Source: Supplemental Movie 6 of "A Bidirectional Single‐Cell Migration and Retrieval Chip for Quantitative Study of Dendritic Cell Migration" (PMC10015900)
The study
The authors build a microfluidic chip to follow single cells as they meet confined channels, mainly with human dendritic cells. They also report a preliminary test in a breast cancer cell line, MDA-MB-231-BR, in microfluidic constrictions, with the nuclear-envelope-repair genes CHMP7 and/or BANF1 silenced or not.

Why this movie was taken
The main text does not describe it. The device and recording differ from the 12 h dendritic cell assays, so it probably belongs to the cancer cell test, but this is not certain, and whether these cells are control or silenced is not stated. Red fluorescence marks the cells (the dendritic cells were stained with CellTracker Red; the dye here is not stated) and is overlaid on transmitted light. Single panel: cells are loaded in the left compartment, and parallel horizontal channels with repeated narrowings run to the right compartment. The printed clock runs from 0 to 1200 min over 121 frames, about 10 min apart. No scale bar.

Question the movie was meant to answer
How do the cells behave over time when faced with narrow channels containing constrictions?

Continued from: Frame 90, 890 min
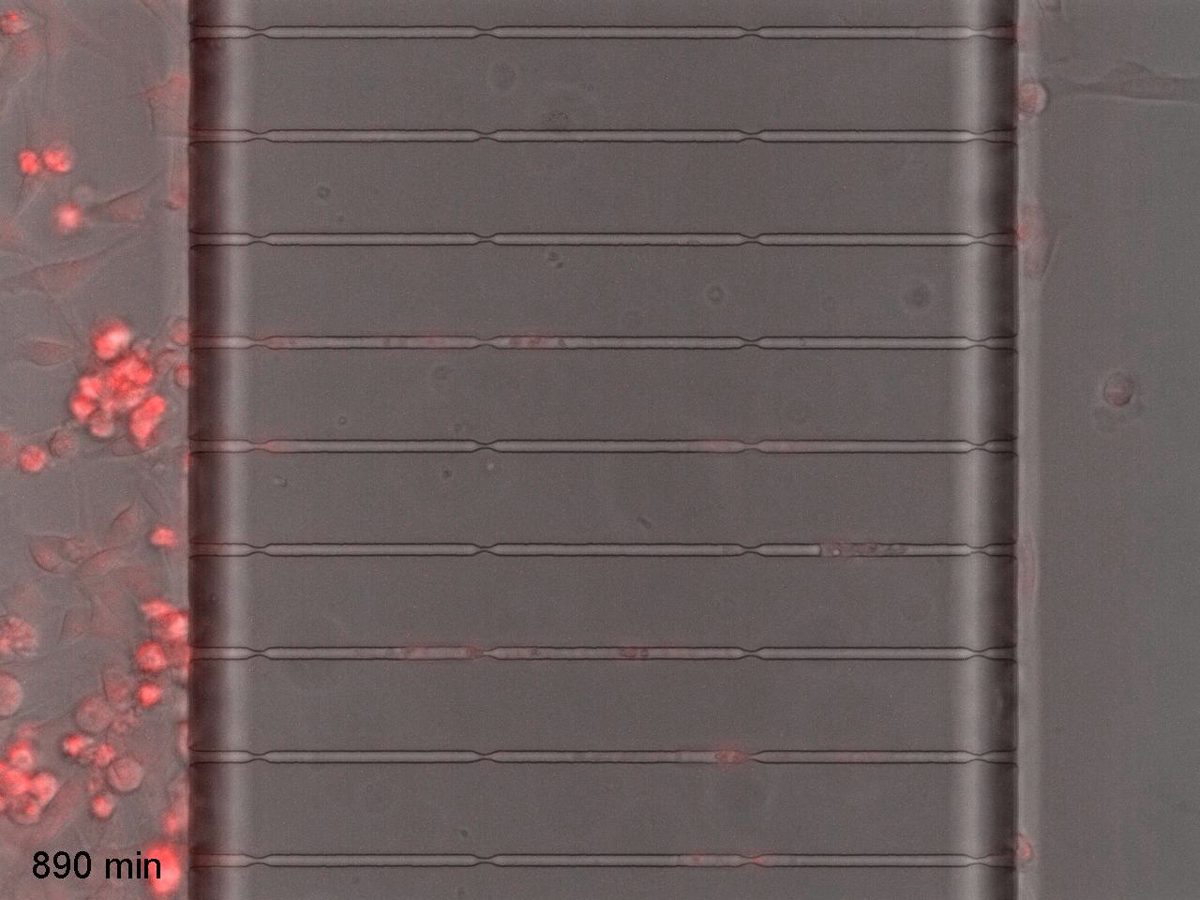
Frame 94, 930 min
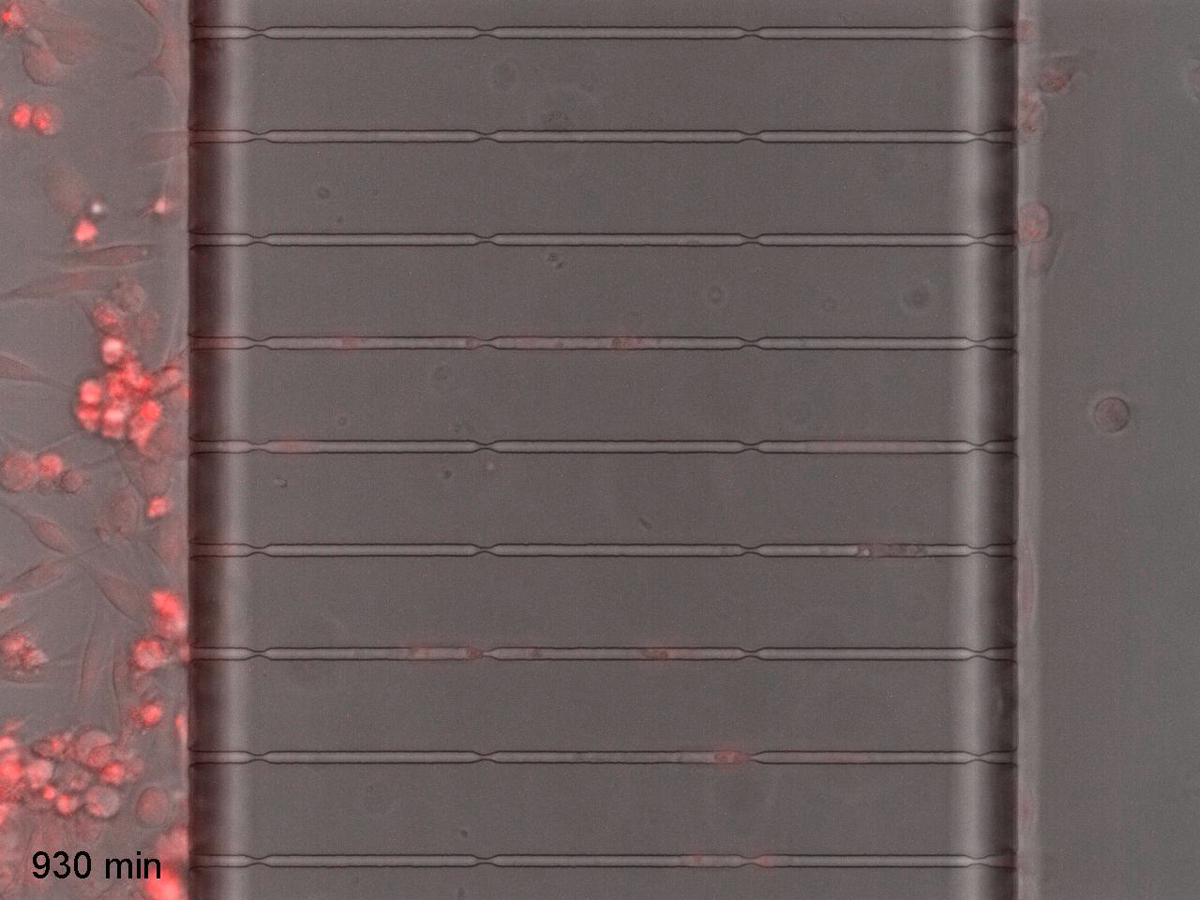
Passage and stalling continue side by side. Beside the rounded cluster, the cell whose front had crossed the third neck pulled its rear through by about 910 min and now lies wholly beyond it. Rapid clearance after the front was established fits rear contraction driving bulky contents through, though the nucleus is unlabelled. Its follower has only edged past the first neck, while cells in the adjacent channel advanced steadily, the leader already well beyond the second neck and the next reaching it.

The lowest-channel newcomer still straddles its third neck, and the bulk held in the long-process cell's channel has not moved, now for about 370 min. The second cell has shifted slightly toward its exit while staying compact and granular, which weakens the idea that it is dying.

One exited cell has rounded at the wall, and the isolated round one remains unspread. In the loading compartment, rounded cells have joined a second cluster while spindle neighbours stay spread, suggesting that substrate adhesion varies between cells.

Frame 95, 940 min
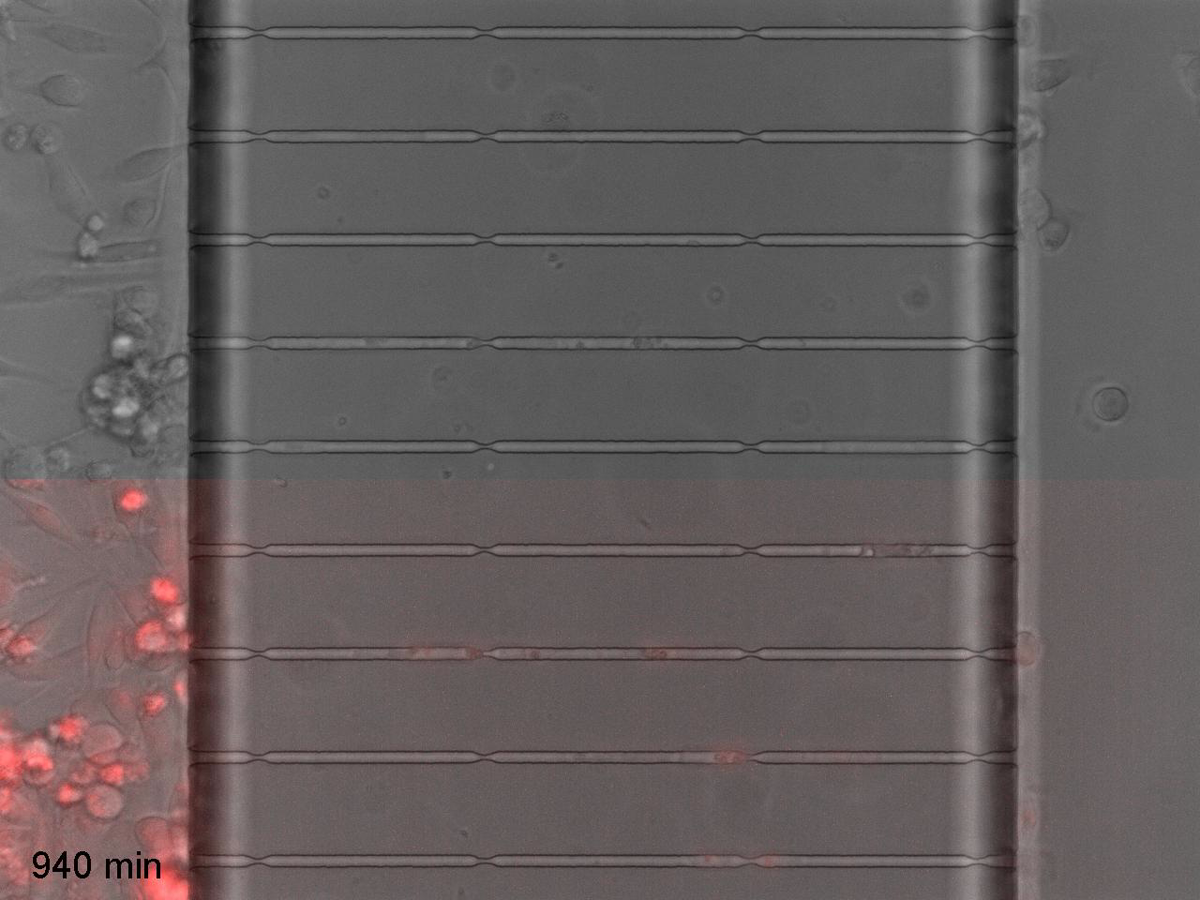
The cells migrate much as before, and those in the upper half have not died or leaked their dye: the fluorescence there stops at a straight edge cutting across the field, a recording fault, while transmitted light still shows intact bodies and the rounded cluster in place. In the adjacent channel, granular material in both the cell beyond the second neck and its follower lies slightly further forward, consistent with continued actomyosin-driven transport, though the change in contrast limits comparison.

Where the dye remains, confinement still divides the cells. The bulk held before the third neck in the long-process cell's channel has not moved, now for about 380 min, whereas the lowest-channel newcomer has edged forward while still straddling its third neck.

On the far side, a round body now bulges from the exit wall beside the lead cell's old channel. At 930 min a flattened cell lay along the wall just beside that exit, so it has probably rounded up, through weakened adhesion or early mitosis. Another wall cell has also rounded, beside one that was already round.

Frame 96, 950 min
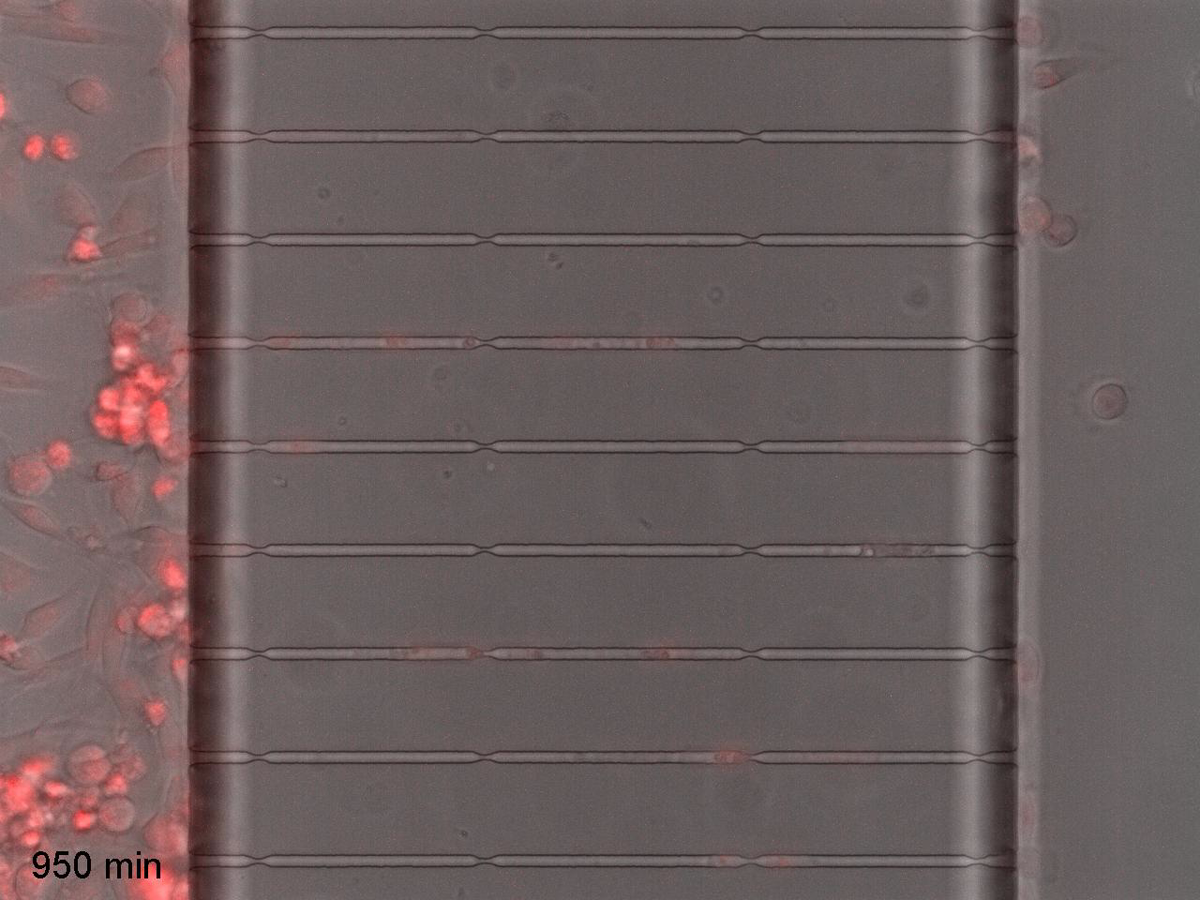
The cells beside the upper channels have kept their dye: its signal is back in the rounded cluster and in the channel occupants, which confirms that the loss at 940 min was a recording fault and not death or leakage.

In the channel next to the cluster, the leading cell lies stretched through the last straight segment toward the fourth neck, while its follower has its whole visible bright portion just beyond the first. The neighbouring channel still holds a file of cells on both sides of its second neck.

The lowest-channel newcomer has edged forward again, with its bright parts on both sides of the third neck shifting together. That fits a cell gradually drawing its contents through by contraction. The bulk in the long-process cell's channel has not moved, now for about 390 min, and the compact granular second cell is also static.

The body that bulged from the exit wall at 940 min has already lengthened along the wall again, so its rounding was too brief for mitosis. The isolated exited cell stays round, as do two touching cells at another exit, and none of these divides in this interval.

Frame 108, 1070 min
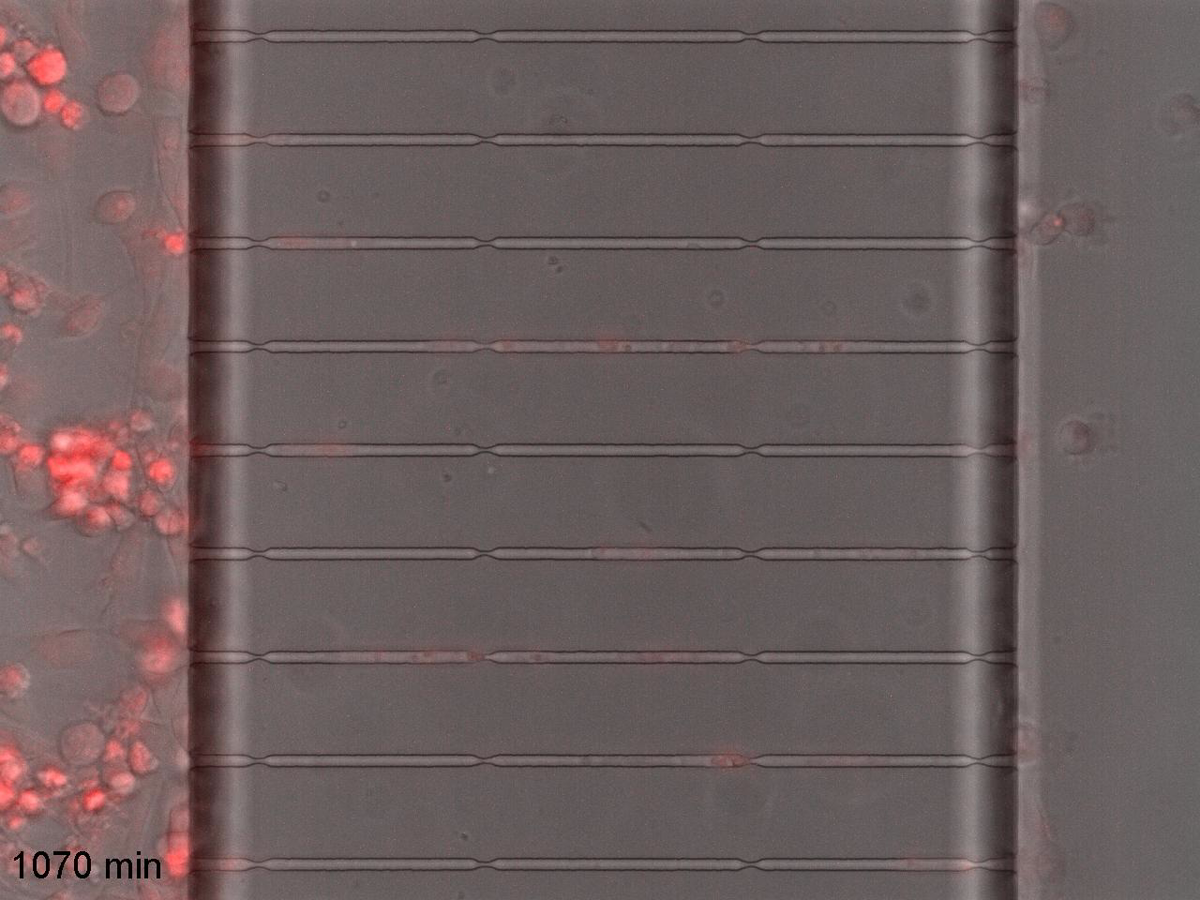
Another exited cell has divided: the large cell that had been round at the wall since about 900 min became two smaller bodies between 1000 and 1010 min, which blebbed and then spread, while the round cell touching it stayed single. Rounding on the far side is therefore mitotic in some cells and not in others.

Movement remains split between quick passage and prolonged arrest. The lowest-channel newcomer escaped its third neck by 970 min, ran ahead until about 990 min, then slowed and now lies at the fourth. A new cell in the second cell's channel went from its first neck to well past its second within about 100 min. Ahead of it, the second cell has lost its granular look and become a fainter, longer streak, perhaps relaxing and spreading. Another cell stretched at its fourth neck has apparently emerged.

The bulk in the long-process cell's channel has now been held for about 510 min. In the lead cell's old channel the two cells around and beyond the second neck have hardly moved, although a newcomer closed up behind them between about 970 and 1040 min, so crowding may add to nuclear trapping, lost contractility or poor health. In the file beside the cluster, the leader now straddles its third neck.

The isolated exited cell became pointed around 990 min and shifted toward the exit wall, so it is not inert. The cluster has gained rounded neighbours and loosened, while two upper channels have gained entrants.

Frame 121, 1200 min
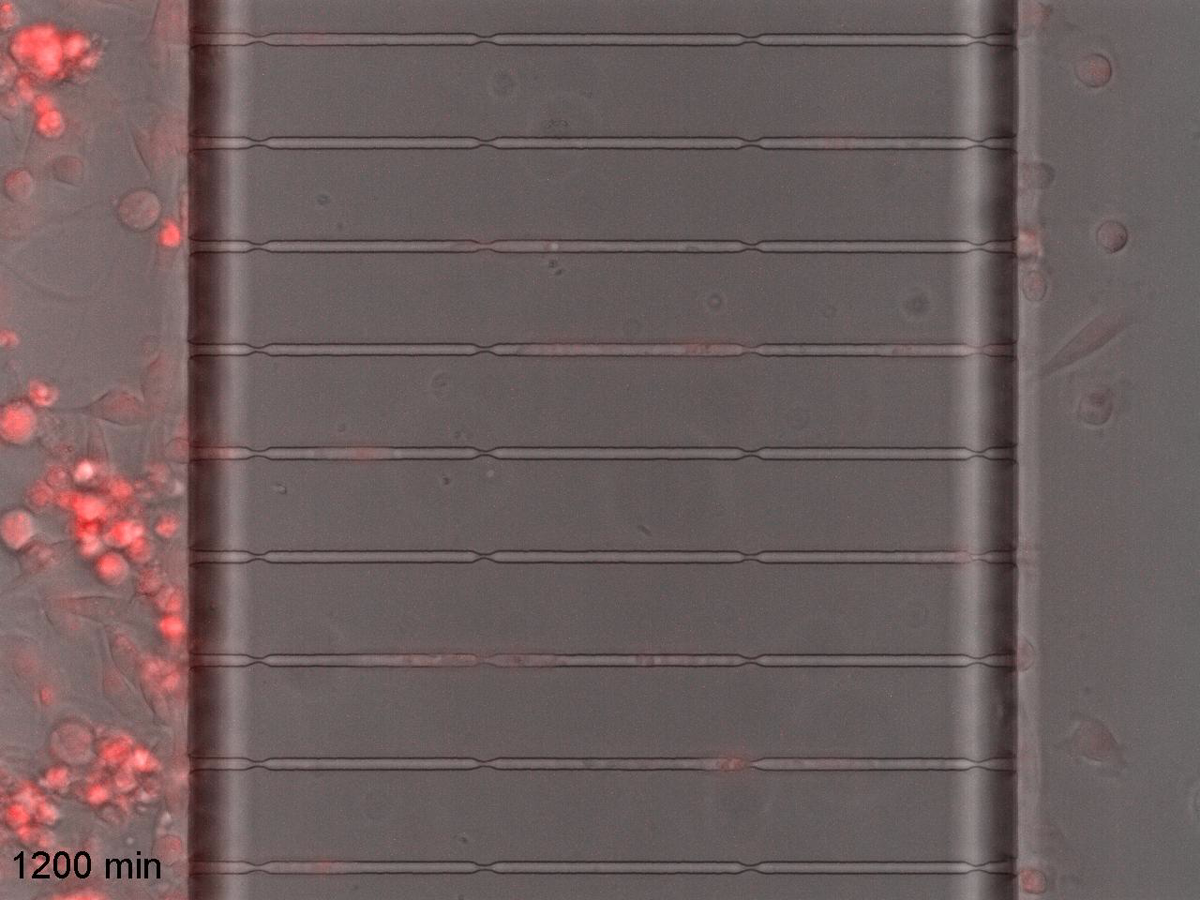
By the end, these cells can still cross repeated constrictions after 20 h, but their pace differs widely. The entrant in the second channel from the top drew its front back to the first neck by 1100 min, then ran from there to beyond its third neck by 1200 min at about two cell diameters per 10 min, without slowing at the necks. It is short, about two cell diameters long, and holds little dye, so a small cell may pass more easily. The follower behind the second cell reached the fourth neck, and the second cell itself has probably emerged by about 1150 min, some 19 h after entering and after about 13 h in the last segment; it was therefore stalled and not dead. The lowest-channel newcomer also exited, with a new follower behind it.

In the long-process cell's channel, the bulk remains before the third neck after about 640 min. Cells pass identical necks nearby, so nuclear stiffness, contractility or health probably differ between cells, but this dye cannot separate these or show silencing effects.

Some exited cells crawl off the wall, one as a long spindle, while others stay round. Spindle cells now spread between the loaded clusters, so substrate adhesion persists there.

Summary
Crossing these channels requires a cell to adhere, extend an actin-driven front through each neck and pull its bulk after it, probably by actomyosin contraction. The cells began as smooth spheres, one already reaching into a channel mouth; several had spread by 20 min, and one had passed its first neck by 40 min. That leader left its fourth neck by 210 min, and another cell followed by 220 min. Most tracked cells moved through the first three necks at nearly the speed they kept between them, from under one to more than two cell diameters per 10 min. Others paused, as when the long-process cell took until about 300 min to clear its first neck. Several slowed sharply in the last straight segment; the second cell stayed there for about 13 h before probably emerging. Entries and exits continued to 1200 min. Some exited cells crawled away, one stayed round for over 500 min, and three divided, at about 820, 830 and 1010 min.

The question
The movie answers it partly. Faced with the necks, the cells can enter, retract, pause, slide back or complete all four squeezes. The first three necks cost most tracked cells little time, so each cell's own traction or contractility seems to set its pace more than the individual squeeze does. Exceptions are clear: a few cells were held at a neck, and one bulk in the long-process cell's channel stayed before the third neck from about 560 to 1200 min. The last segment and fourth neck delayed cells most. Later divisions show that at least some cells remained viable. The movie cannot show nuclear rupture, repair or any effect of CHMP7 or BANF1 silencing, because the nucleus is unlabelled and the condition and comparison are missing.

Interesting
1. Cells that had moved steadily, such as the topmost, second and two-lobed cells, slowed about three- to fivefold between the third and fourth necks, while the lead, wall-hugging and one later entrant slowed less. A front that loses grip at the open exit, a nucleus resisting the last neck, or fatigue are possible. The slowing is clear; its cause is not. Nuclear and myosin reporters, and channels with the last neck removed or moved, would separate these.

2. Three exited cells rounded and split into two, one almost at once after emerging, while an isolated round cell did not divide for over 500 min. Rounding after squeezing is therefore mitosis in some cells and probably weak adhesion or damage in others. The divisions are well supported; whether squeezing changes their timing or fidelity is unknown. DNA, cell-cycle and caspase markers, against cells from wide channels, would test it.

3. Exited cells are much dimmer at 1200 min than the compact cells still loaded. Division and dye loss could contribute, as could uneven illumination or condensation of unhealthy loaded cells. Bleaching alone is unlikely, because the held bulk's peak fell only about a tenth between 700 and 1200 min. A stable fluorescent protein, viability staining and unconfined controls would help.

